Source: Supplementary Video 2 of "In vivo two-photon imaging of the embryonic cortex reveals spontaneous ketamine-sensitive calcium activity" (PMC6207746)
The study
The authors image calcium and cell motility in the cortex of living E14-15 mouse embryos still connected to the mother through the umbilical cord, and test how anaesthetics given to the mother or embryo affect them.

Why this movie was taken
It is the baseline recording, before intraventricular ketamine injection, in an E15 embryo with the mother under isoflurane. Cells are loaded with the calcium dye Fluo-4AM, injected into the ventricle (greyscale, brighter when calcium rises). Single panel, one focal plane. The strain is not stated for this movie. Methods give acquisition at 1.2 frames per second; playback is 50 fps, but many file frames are repeats (about 356 distinct of 1067), so elapsed time is uncertain. No clock or scale bar is visible. The legend gives the field as 528×536 µm, which equals the pixel size of the file and may be an error. Stacks were generally Kalman-filtered and registered, with strong motion frames removed; the embryo's heartbeat and other physiological processes can leave movement artefacts.

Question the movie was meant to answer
What does the Fluo-4 signal of the loaded cells do over time before any drug is injected into the embryo?

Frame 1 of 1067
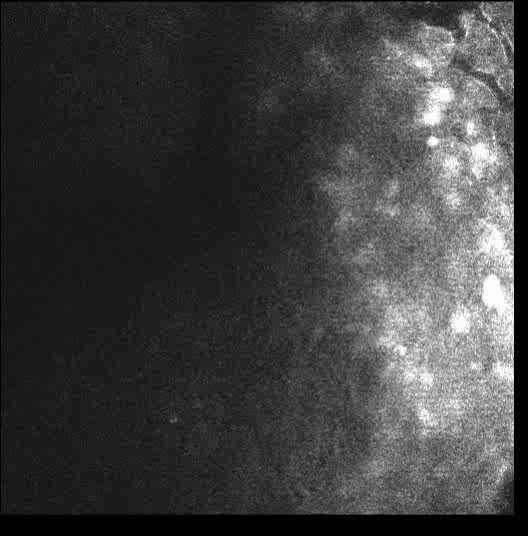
The embryonic cortex at E15 is still being built: radial glia divide beside the ventricle, intermediate progenitors add neurons, and young neurons migrate outward to the cortical plate. In earlier work with this kind of live-embryo preparation, Fluo-4AM injected into the ventricle loaded mainly Tuj1-positive young neurons of the forming cortical plate, above the Sox2-positive progenitors [PMC4701926]; so the bright cells are probably mostly young neurons. In other studies, immature cortical cells show spontaneous calcium rises, driven by release from internal stores (often triggered by ATP), by entry through voltage-gated channels, and by GABA and glutamate receptors. These signals help regulate division, differentiation and migration. Cells trap Fluo-4 after their esterases cleave the AM ester, so the dye reports cytosolic calcium. This recording sets the baseline before ketamine, an NMDA-receptor blocker, although maternal isoflurane crosses the placenta and may already dampen activity.

At this moment, loaded tissue occupies one side of the field, where compact bright cells or small clusters stand out from a diffuse glow, probably dye in neighbouring cells and processes above and below focus. The rest is nearly dark, most likely because little dye reached it or the curved cortex leaves the focal plane. Dark branching channels in one corner of the loaded tissue are possibly blood vessels excluding dye. A single frame cannot separate high calcium from heavy loading; the brightest cells look saturated, so further rises there could be hidden. No marker here identifies any single cell.

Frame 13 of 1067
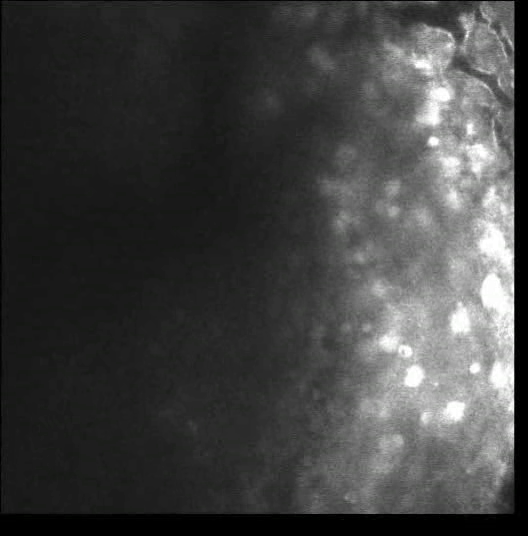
The loaded cells show no clear calcium transient here: after one abrupt change at the very start, each holds a nearly steady Fluo-4 signal. In that first step, several cells in the lower loaded tissue become compact and bright where there had been only a diffuse glow, while cells nearer the dark channels keep their places. Synchronous calcium entry could brighten several cells together, but they also sharpen and appear slightly displaced as the noise falls. A small tissue shift bringing them into focus, plus frame averaging, is therefore the likelier cause, and this step should not be counted as activity.

The steady signal afterwards probably reflects resting calcium and uneven dye loading, though saturation could hide rises in the brightest cells. One small cell now looks ring-like, possibly because its nucleus or a vacuole holds less dye. In other studies, progenitor calcium transients last seconds to tens of seconds and recur sparsely, so silence over about ten seconds, at 1.2 frames per second, does not yet show that isoflurane has suppressed them.

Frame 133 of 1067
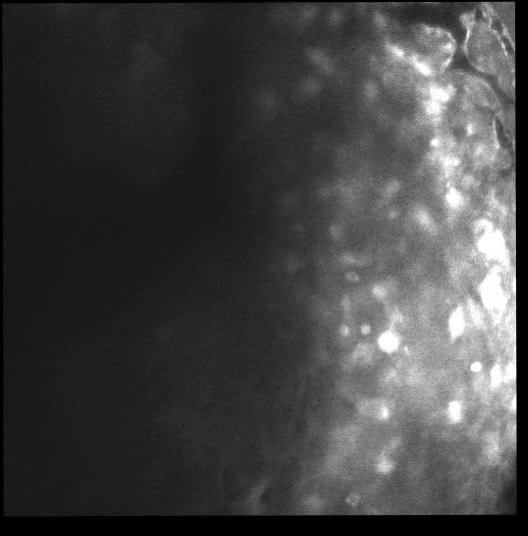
Two small bodies beside the dark channels give brief Fluo-4 rises that their neighbours do not share, the first convincing calcium transients of the recording. One, inside the tissue enclosed by the channels, flashes for about 12 s at half height. As it fades, another on the channel border swells to near saturation and decays over about 17 s, without moving. The channel outline and nearby cells barely follow, so cytosolic calcium rising and being cleared fits better than a change of focus; store release and channel entry cannot be told apart.

Elsewhere, the cortex is probably moving slowly through the focal plane, so most brightness changes reflect which cells are optically sectioned. The ring-like cell and its bright neighbour fade, partly return together, then fade again, while cells deeper in the lower loaded tissue sharpen in opposite phase. The dark channels later change outline; calcium alone could not do that. Migration would not carry so many cells in and out together.

One cell beside the ring-like cell brightens early and stays bright. A sustained calcium rise is possible, but its rounder later outline also fits a section nearer its middle.

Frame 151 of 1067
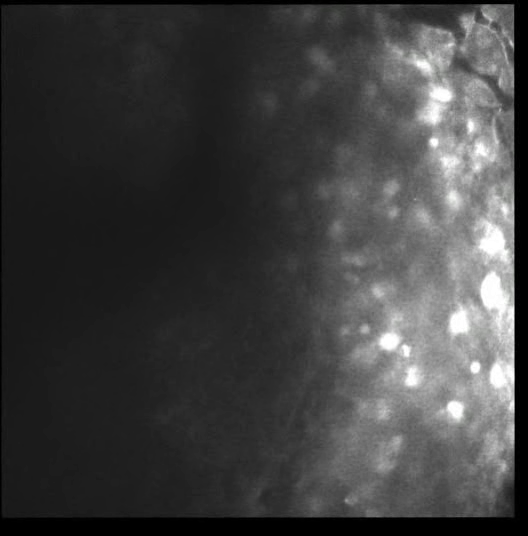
The tissue is probably still sliding through the focal plane, now steadily in one direction, so different cells are being sectioned rather than switched on. Below the large round bright cell, a cell emerges from the diffuse glow over successive frames and then stays bright, while the small body touching the large cell grows from a speck into a paired profile. A calcium rise could brighten the emerging cell over the roughly 15 s covered here. But over the same period the two small round cells nearby, the small ring-like profiles and cells deeper in the lower loaded tissue all dim, and several saturated cells change outline.

The dark channels support the movement reading: one pocket closes while the adjoining channel widens and its bright border fades, as expected if branching vessels are cut at another depth. Active vessel narrowing alone would not explain the scattered cell changes. The emerging cell remains a candidate for activity only if its signal later decays while its neighbours stay in focus.

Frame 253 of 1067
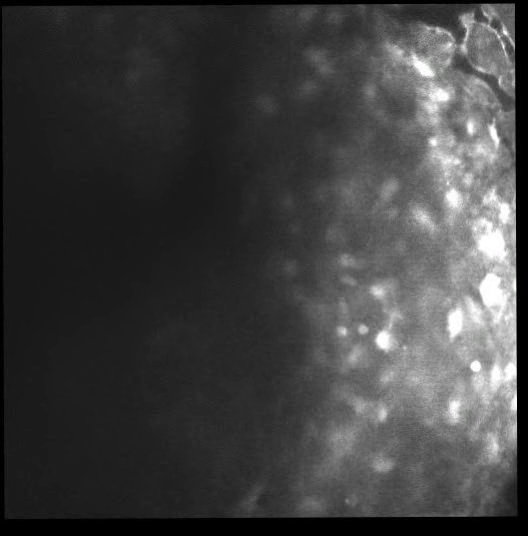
The cortex appears to rock back and forth through the focal plane, and the candidate calcium event from the last note does not survive the test. The cell that emerged below the large round one drops out abruptly, returns faintly, then fades again, but the small body touching the large cell shrinks to a speck, regrows and shrinks in step. The two small round cells nearby and the cells deeper in the lower tissue sharpen whenever that pair fades, so the earlier one-way slide was only one phase of this rocking.

The excursions are irregular, returning after some tens of seconds, which suggests physiological movement. Embryonic heartbeat or maternal breathing, sampled at about one frame per second, could be aliased into such slow swings, but occasional embryo movement fits as well.

The large cell shows a strand-like extension in one phase, possibly its process or a neighbour's. A thin cell on the border of a dark channel becomes near-saturated late in this stretch. Calcium entry is possible, but the tissue is swinging through depth then, so it does not count as a transient. The small round cell near the tissue edge stays bright throughout. No cell shows a convincing independent rise here, but saturation and motion could hide one.

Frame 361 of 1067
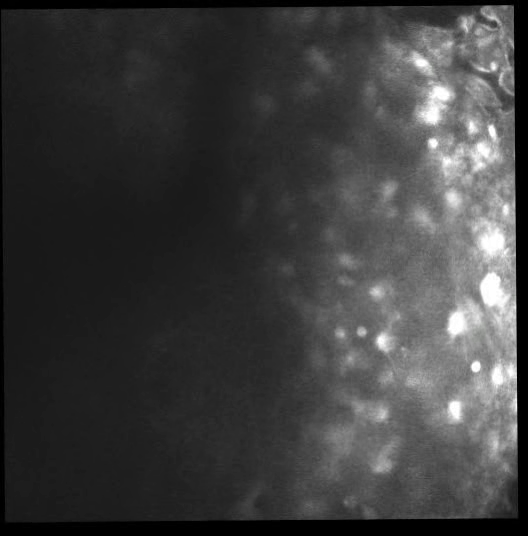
A body inside the tissue enclosed by the dark channels gives a convincing calcium transient late in this stretch. It lights up to near saturation where only faint glow lay before, and has largely faded about 18 s later without moving. Sections at a similar depth show it dim, so focus explains this poorly. It is the same place that flashed early in the recording, so one cell there may be firing repeatedly.

Away from it, the cortex rocks modestly, then shifts clearly at the end. The large round cell shrinks and dims midway, then partly recovers, while the two small round cells beside it change little. A fall and return of cytosolic calcium could do that, but its outline also narrows toward the strand, and on recovery a fine process appears on its opposite side. That fits different depths through one cell and its neurites, though whether it is a migrating neuron cannot be told.

The late shift reaches far beyond this cell. The dark channels break into small loops with bright rims, while below them a pair of bodies and a small round cell sharpen together. Folded meningeal or vascular tissue cut at a new depth would look like this; vessel remodelling would be far slower.

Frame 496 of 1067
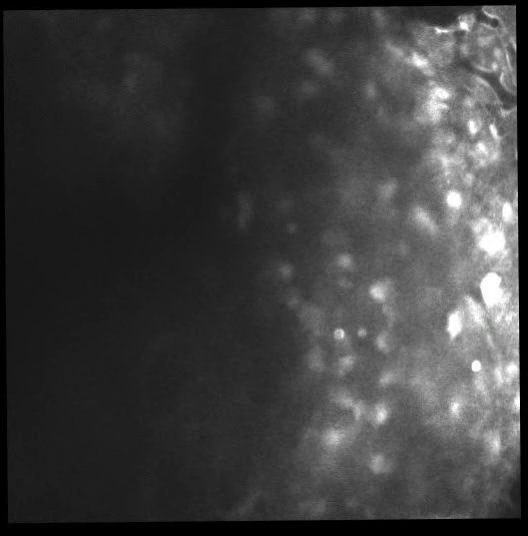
A small bright round body leaves its place below the dark channels and travels through the tissue, the main event of this stretch. It had sat still and near-saturated from the start. It now slides away from the channels, fades briefly, reappears farther on, and streaks toward a dimmer cell, coming to rest over it as the bright compact cell. The path is about four of its own widths in some 35-40 s, while neighbouring tissue shifts hardly at all. Neither calcium nor focus readily explains a bright spot vacating one site and arriving at another. If the stated scale holds, it moves about 1.5 µm per second, far too fast for typical neuronal migration; a blood-borne or amoeboid immune cell in or beside a small vessel is my guess. Cells lighting in sequence could mimic part of the path, because its identity across the brief fade is inferred.

Meanwhile, the cortex keeps moving through the focal plane. The large round cell loses its fine process first and then stays dim, as if the section moves off the cell. Of the two small round cells beside it, one sharpens into a bright ring, probably dye-filled cytoplasm around a less-loaded nucleus or vacuole, while the other shrinks. Two cells near the lower tissue edge dim and brighten together, again like focus.

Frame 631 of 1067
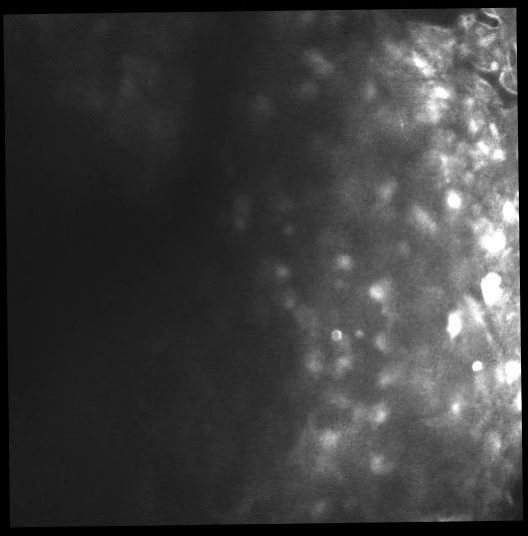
The cortex makes another brief excursion through the focal plane and then largely returns, and most cells follow it. In the cluster below the dark channels, one body brightens into a compact spot early and soon sinks back into diffuse glow. Its rise and fall would suit a transient, but a narrow cell and a bright cell toward the field's edge fade as it appears and return later, while another cell lower down sharpens briefly, so focus explains it.

The body in the tissue enclosed by the channels is a better candidate. It lights up again soon after the excursion, dims, and lights once more later, much as it did at a steadier depth before. Some rocking coincides with these flashes, so they are probable rather than proven calcium rises.

Near the edge of the field, the returning cell ends larger and brighter, and a second cell lower down, beside the steady small round one, also becomes near-saturated and stays so. Sustained calcium entry is possible, but cells entering focus fit equally well, since neither decays here. The compact cell where the travelling body came to rest stays bright and in place, its outline changing with depth. The ring-like cell keeps its dim centre.

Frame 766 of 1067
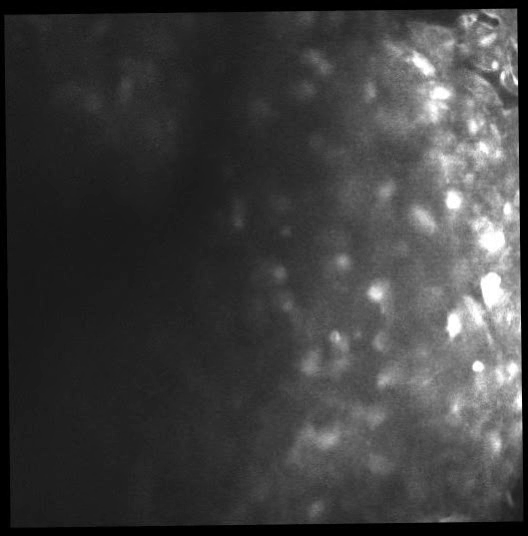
A small body between the compact cell and the field's edge gives a convincing calcium transient late in this stretch: it lights where only glow lay, peaks and is gone in about 18 s at half height, without moving, while cells beside it stay bright. Farther toward the dark channels, another cell had already brightened near the start and sunk back over about 35 s. Both rise well above their level in other sections at similar depth, so cytosolic calcium rising and then being pumped out or into stores fits best.

The near-saturated cell at the field's edge fades, but less tellingly. It shrinks to a small spot early, while a narrow cell just above it sharpens, so a small local depth change remains possible, and saturation hides how its signal fell. The cell beside the steady small round one also loses its bright area, so neither candidate for sustained calcium entry from the last note holds.

A wider shift follows: two cells in the lower tissue blur, an oblong cell brightens and then partly settles, and the ring-like cell becomes a paired profile as its small companion nearly vanishes. The dark channels change section again, ending with bright-rimmed loops. Such coordinated change across cells and probable vessels fits movement through focus. The small round cell stays bright throughout.

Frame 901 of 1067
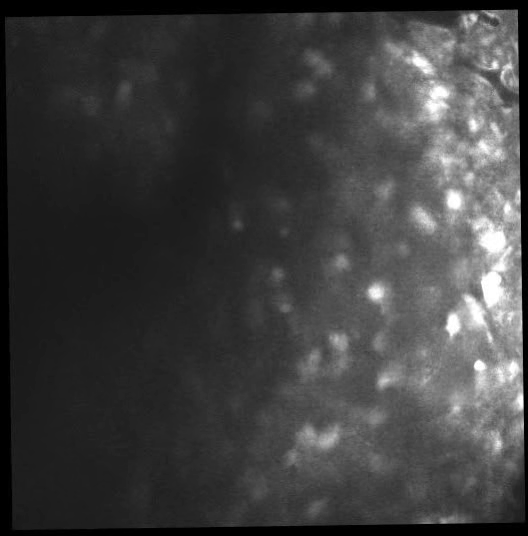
More cells near the dark channels give clear calcium transients, although movement continues. A small body just above the compact round cell lights up and is gone after about 13 s at half height; it is faintly visible in the same place before and after, and the compact and oblong cells beside it barely change. Soon after, a cell and a smaller patch farther toward the channels brighten as the oblong cell dims and the channels change section, so focus probably explains those. Then a cell next to them, one that also rose in the previous stretch, swells to near saturation, stays bright after the oblong cell recovers, and fades over a total of about 23 s. Later the tissue returns to a similar depth and this cell stays dim, so focus alone does not light it. Cytosolic calcium rising and being pumped back out or into stores fits both events. Store release or channel entry could be the source; the dye cannot tell, and a small local tilt is still possible.

A late depth change blurs the ring-like cell and sharpens strands beside the saturated edge cells. Maternal isoflurane has therefore probably not silenced this cortex completely.

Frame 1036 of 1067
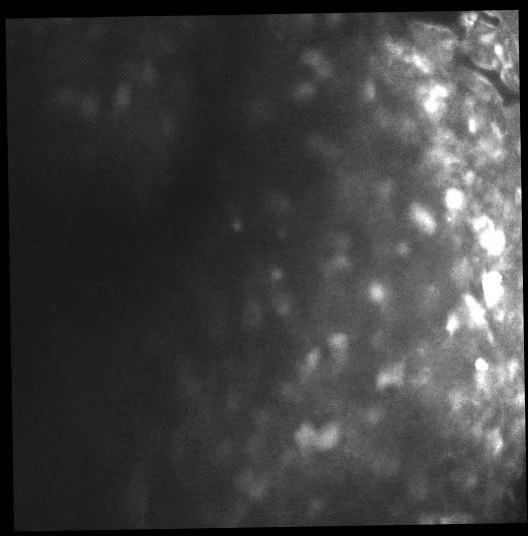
The cortex rocks repeatedly through some of its widest depth swings, then shifts again at the end, so many cells again give movement-driven signals. In that last step the oblong and compact cells brighten and enlarge, while the large round cell shrinks and loses its strand. A cell above it fades, a small body nearby sharpens, and the dark channels change section. Calcium entry would not explain such opposite changes along with altered vessel outlines.

Against this background, a small body on the border of a dark channel brightens and fades over about 18 s, and comparable sections show it dim; that is a probable calcium transient. As it fades, two other cells rise. One lies between the compact cell and the channels and swells to near saturation, more than in earlier swings to the same depth, then partly sinks before the final shift. The other, in the tissue enclosed by the channels, brightens and has not decayed. By contrast, a spot low in the tissue appears, fades, returns and vanishes in step with the rocking.

Activity under maternal isoflurane is thus sparse but present, and its cells again lie near the channels. Movement and saturation prevent a reliable count, so later drug effects would need to be separated from motion.

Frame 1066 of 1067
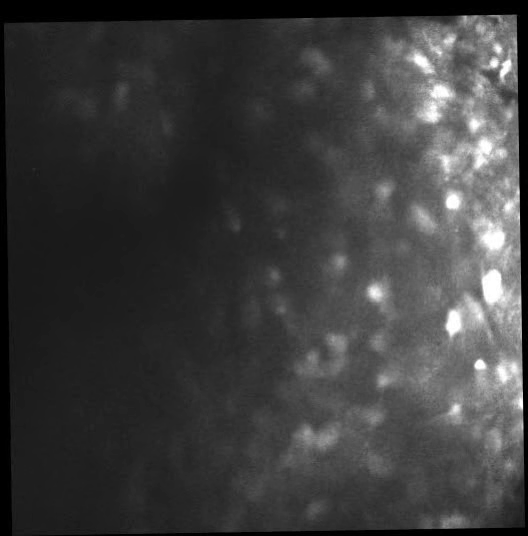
The cortex now rocks back through the focal plane, reversing the shift in the last note. The oblong cell dims and the compact cell shrinks, while the large round cell regains its strand and the cell above it sharpens as the small body nearby fades. Because so many cells reverse together, movement explains these changes better than calcium does.

One signal does not simply follow that swing. The cell in the tissue enclosed by the dark channels, already rising, reaches near saturation and then falls clearly by the end. A calcium rise lasting some tens of seconds would do this, though the shifting section makes its true time course uncertain.

Near the field's edge, a small cell grows steadily to near saturation as its neighbour fades to a faint outline. Calcium entry could add to its rise, but the opposite changes suggest that one cell is entering focus and the other leaving. Lower down, the spot that comes and goes with the rocking returns with fine processes, so its shape, and not only its brightness, has come into focus; it is a cell whose identity remains unknown.

The baseline ends with mostly steady or motion-driven Fluo-4 signals and a modest number of brief calcium rises. Saturation and movement could hide more.

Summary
At E15 the cortex is still being built. Fluo-4 reports cytosolic calcium, and in earlier work with this preparation the dye loaded mainly young neurons of the cortical plate [PMC4701926]. The signal here also depends on dye loading and focus. If each file frame is one acquired frame at 1.2 per second, as the clock in a companion movie suggests, the recording lasts about 15 minutes, longer if motion frames were removed.

After an abrupt early step, probably a focus shift (frames 1-13), the cortex slid and rocked irregularly through the focal plane, with a slow net change of section; several bright cells present at frame 151 were gone by frame 496. Many cells and the dark, probably vascular, channels changed together, which fits movement better than calcium. The large bright cells and one small round cell stayed near saturation. Against this background, about eight brief rises in about six bodies stood out, all toward the dark channels. Between frames 417 and 461 a bright round body travelled from near the channels to the site of the compact cell.

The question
Before any drug is injected into the embryo, most loaded cells hold a steady Fluo-4 signal or change with tissue movement, while a minority give brief independent rises lasting roughly 12-35 s at half height. Frames 133, 253 and 496 show the movement-linked changes. The clearest rises peak near frames 65, 81, 347, 731, 805 and 843, with good candidates near 649 and 997. They stay in place, exceed the cell's level in other frames at similar focus, and decay. One body in the tissue enclosed by the channels rose at frames 65 and 347, and probably again later. The same analysis of the companion recording after ketamine finds far fewer such events (1 against 25 strong candidates, in about half the loaded area). The 25 include motion effects, and the two recordings show different views, so this only supports the reading. Saturation, movement and smoothing between frames prevent an exact count, and maternal isoflurane may already have lowered activity. This is therefore not an undrugged baseline, but the cortex is not silent.

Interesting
First, the transients cluster near the dark channels, and one body there seems to fire repeatedly. They could come from perivascular, meningeal or young neural cells signalling there. Confidence is moderate that they are calcium and low on cell type. Labelling vessels and cell types, with a calcium-insensitive reference dye and fast volume imaging, would separate these readings.

Second, the travelling body moves about four of its own widths in some 35-40 s while its neighbours stay still. If the stated scale holds, that is about 1.5 µm per second, far too fast for typical neuronal migration. A blood-borne or amoeboid immune cell is my guess; a vessel dye with a microglia or leukocyte reporter would test it. Separately, dim cells deep in the poorly loaded side drift away from the bright cells throughout, while the compact cell hardly moves. Between frames 496 and 1066 this is roughly 10 µm in about 8 minutes if the scale holds, with a similar drift before. Frame rotation during registration explains only part of it, and the whole group moves together, so tissue swelling or deformation is likelier than migration. Fiducial beads tracked in three dimensions would test it.

Third, the small round cell near the tissue edge stays near-saturated throughout while neighbours come and go. It may be stressed or dying with high calcium, or simply heavily loaded; I am unsure. A ratiometric indicator with a death marker such as propidium iodide would distinguish these.

